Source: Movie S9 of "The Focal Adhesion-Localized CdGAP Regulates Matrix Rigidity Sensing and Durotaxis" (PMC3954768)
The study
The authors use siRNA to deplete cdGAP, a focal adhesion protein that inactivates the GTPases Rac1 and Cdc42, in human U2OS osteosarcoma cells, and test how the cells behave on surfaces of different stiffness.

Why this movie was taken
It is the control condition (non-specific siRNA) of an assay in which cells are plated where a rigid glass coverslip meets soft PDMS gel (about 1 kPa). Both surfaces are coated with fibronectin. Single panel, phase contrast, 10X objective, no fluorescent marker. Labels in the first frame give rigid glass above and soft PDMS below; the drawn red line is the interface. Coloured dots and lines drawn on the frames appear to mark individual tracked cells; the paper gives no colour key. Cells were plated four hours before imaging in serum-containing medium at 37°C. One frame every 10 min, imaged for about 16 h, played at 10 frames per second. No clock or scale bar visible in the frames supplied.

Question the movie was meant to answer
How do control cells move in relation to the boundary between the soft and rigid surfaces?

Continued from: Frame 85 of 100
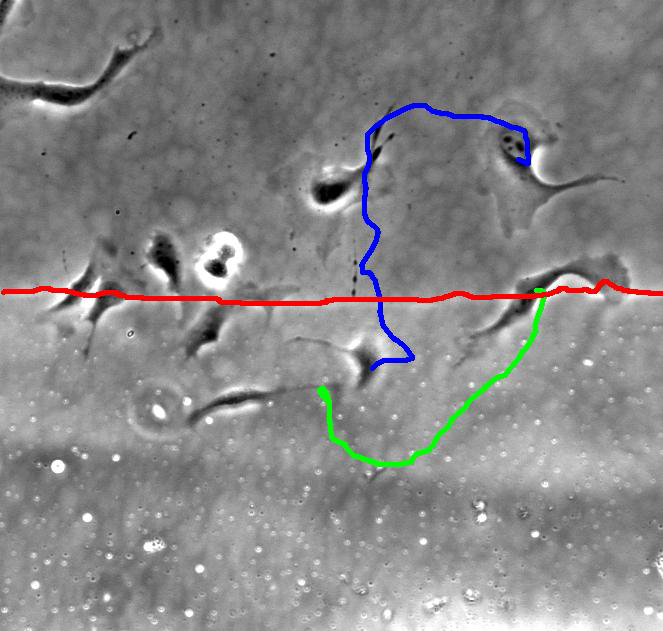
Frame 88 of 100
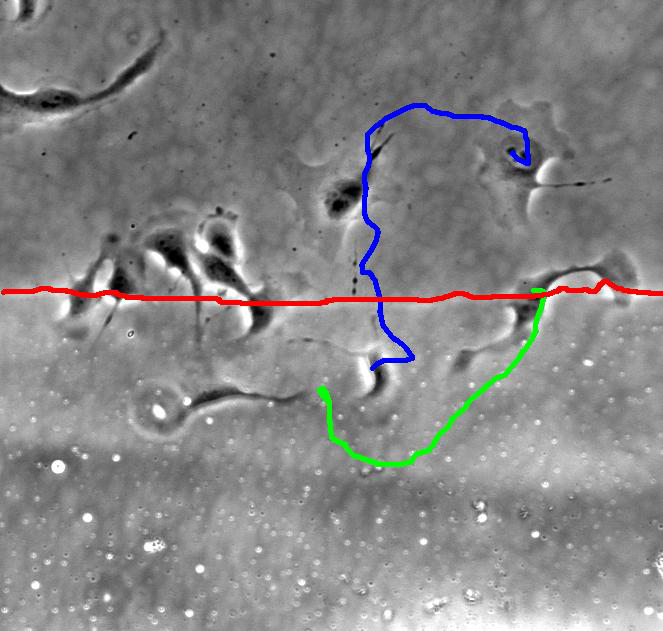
Both glass-born daughters are rebuilding adhesions quickly: one flattens and elongates toward the boundary within about 20 minutes, while its sister keeps a partly haloed body with a lobed edge on its outer side. That speed does not isolate stiffness, since the earlier gel pair respread unevenly between sisters.

The gel sister I described as being pulled forward reaches the line within about 10 minutes as its rear thins, but then its glass lamella narrows and the body settles just on gel. The elongating daughter meets its front, so contact inhibition or obstruction may have cut the advance short. The other older daughter fans a lamella on glass yet sends a tail back over gel, which thins.

The wanderer's body slips further onto gel between a thinning glass-side arm and a broadened gel foot, so both ends probably still hold. One of the lowest cell's daughters draws mostly onto glass, tail trailing. On glass, the upper cell spreads again, and the first crosser's rear process thins to a beaded thread.

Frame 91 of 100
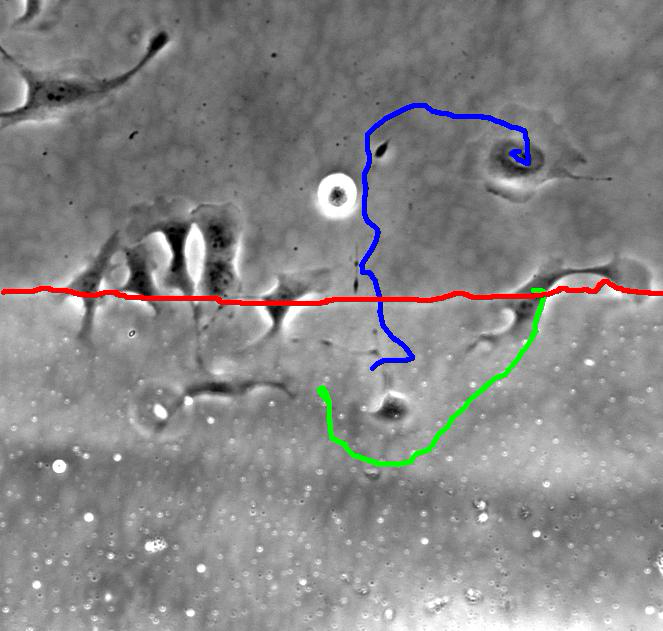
The upper glass cell now appears to enter mitosis, having only recently spread again. It draws in within about 10 minutes and by 20 is a halo-edged ball with a dark granular centre, leaving behind the remnant of the first crosser's old tail on which one of its processes had rested. Condensed chromosomes would fit, but no cleavage is visible, so detachment remains possible.

At the boundary, the gel sister supports the contact-inhibition reading. The glass-born daughter withdraws its tip within about 20 minutes, and the gel sister then brings its body across the line and sends a lamella onto glass, away from that daughter, though its tail still holds gel. Both glass-born daughters are now flat, with nucleoli visible. The lowest cell's daughters draw farther onto glass, one trailing a tail on gel.

One of the gel pair moves deeper into gel and compacts, shedding beaded fibres, as expected of a cell with no glass contact to pull on. The wanderer's gel foot thins, but its body still straddles. The first crosser broadens its rear edge without travelling far.

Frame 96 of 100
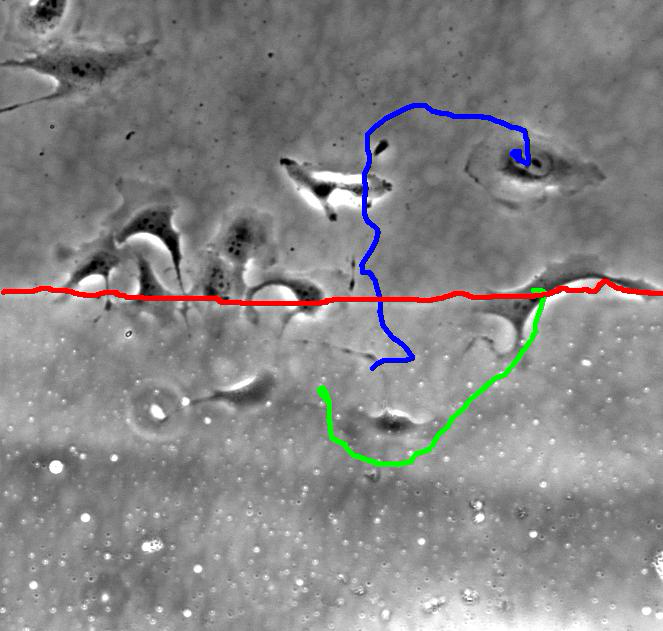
The upper glass cell was in mitosis: its ball pinches into two lobes within 10 minutes, then its edges spread and by about 40 minutes more it is an angular, partly haloed pair. As with the earlier glass division, adhesion rebuilding starts promptly after cleavage.

At the boundary, several cells draw in their gel-side ends and gather on glass. The cell at the cluster's outer end loses most of its gel tail within about 20 to 30 minutes, and the gel sister's tail thins as her body flattens along the glass edge. Another cluster cell fans a wide lamella onto glass, its trailing end tapered toward the line. Contraction releasing weaker gel adhesions would explain this, although crowding may also push lamellae outward.

Without glass contact, one of the gel pair retracts both ends, then repolarises, while the other elongates parallel to the line. The wanderer broadens on both surfaces, still straddling, and the first crosser hardly travels.

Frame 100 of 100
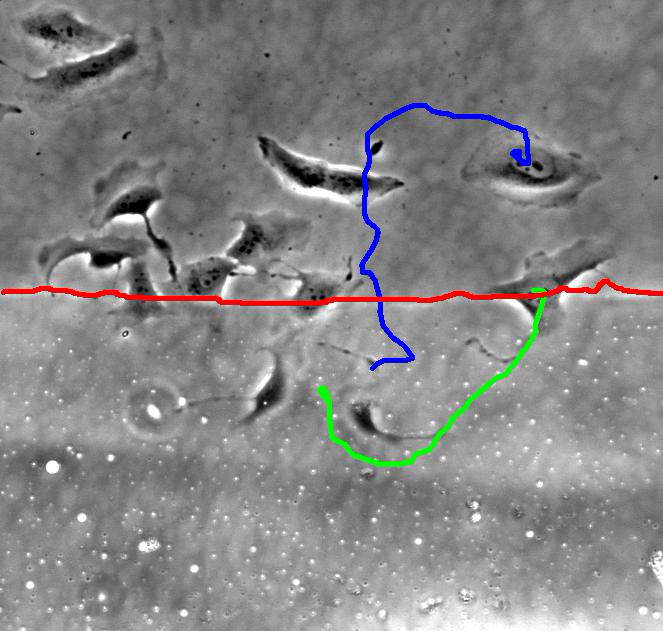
Rear release at the gel edge is still shifting cells onto glass as the movie ends. The cluster cell with the wide lamella carries its body away from the line while its tail stretches back onto gel; the tail then recoils onto glass within about 10 minutes, as if weak gel adhesions failed. The outer cell also loses its gel tail and elongates along the glass. Not every cell lets go: another in the cluster keeps a broad foot on gel, and the gel sister withdraws her glass-side arm to threads after touching a neighbour and still straddles, consistent with contact inhibition.

The wanderer's gel foot shrinks as its lamella broadens on glass, but a foothold on gel remains. The upper cell's daughters flatten into a joined crescent, while the gel pair repolarises without reaching glass.

Overall, these controls favour glass once they grip it, but division, contact and lingering gel adhesion interrupt crossings. I saw no cell established well inside glass return to gel. This movie alone cannot show cdGAP's contribution.

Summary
These U2OS cells migrate by gripping fibronectin, contracting actomyosin and releasing the rear, and the stiffness step probably biases which end holds. All four tracked cells began on gel, and most were polarised within about 50 minutes. The farthest gripped glass first; its body followed by about 3 h 40 min (frame 23), then moved deeper as its tail failed (5 h 50 min). A second cell slipped back, regripped and reached the line by 8 h, but rounded there and divided by about 8 h 50 min. The lowest cell straddled the line, then rounded on gel and divided around 11 h. The wanderer looped through gel, reached the line at 12 h and still straddled it at the end. Untracked cells divided on gel (about 8 h 20 min) and on glass (just before 14 h and at about 15 h 10 min). In the last two hours, most daughters at the boundary gathered on glass as gel tails withdrew, although two kept footholds on gel. At 16.5 h only the untracked gel cell's two daughters lay wholly on gel. Adhesions, tension and GTPase activity are inferred, not seen.

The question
Control cells near the boundary tend to move from soft gel toward glass, and none seen well inside glass returned. The movie answers this partly. Frames 8 to 36 show one complete crossing; frames 85 to 100 show daughters shifting onto glass. Against a simple rule, frame 36 shows one cell slipping back and another circling in gel, frame 68 shows daughters polarising into gel, and the wanderer never fully crosses. Only one of four tracked cells crossed fully without dividing. The sample is small, sisters are not independent, and fibronectin density or a step in height could also bias movement. In the study's knockdown movie (S10), two tracked cells that began on glass moved into gel, came back and crossed the line again. That contrast fits a role for cdGAP, but all tracked controls began on gel, so the two movies do not test the same crossing.

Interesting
1. Mitosis seems to reset migration. Two tracked cells rounded at or beside the line (followed by division in frames 54 and 68), and their daughters repolarised in differing directions. Rounding is clear, and focal adhesions are known to disassemble at mitotic entry (PMC9106588); loss of directional memory is a guess. Paxillin and centrosome imaging, with and without a CDK1 inhibitor, could test it.

2. Rear release may set crossing time. Bodies often advanced only after gel tails thinned or recoiled (frames 13, 36 and 100). I am moderately sure of the sequence, less of the cause. Laser-cutting tails or inhibiting ROCK, with traction force microscopy, would test it.

3. Respreading after division varied on gel. One daughter of the untracked gel cell stayed round for about four hours while its sister spread, yet the lowest cell's daughters, also born on gel, flattened within about an hour and a half, one of them after reaching the line. The first glass-born pair flattened within about an hour. Softness may make adhesion rebuilding unreliable, but it is not sufficient to delay it, and so few pairs give low confidence. Timing many divisions on uniform gels of graded stiffness, with labelled integrins and matched fibronectin, would test it.

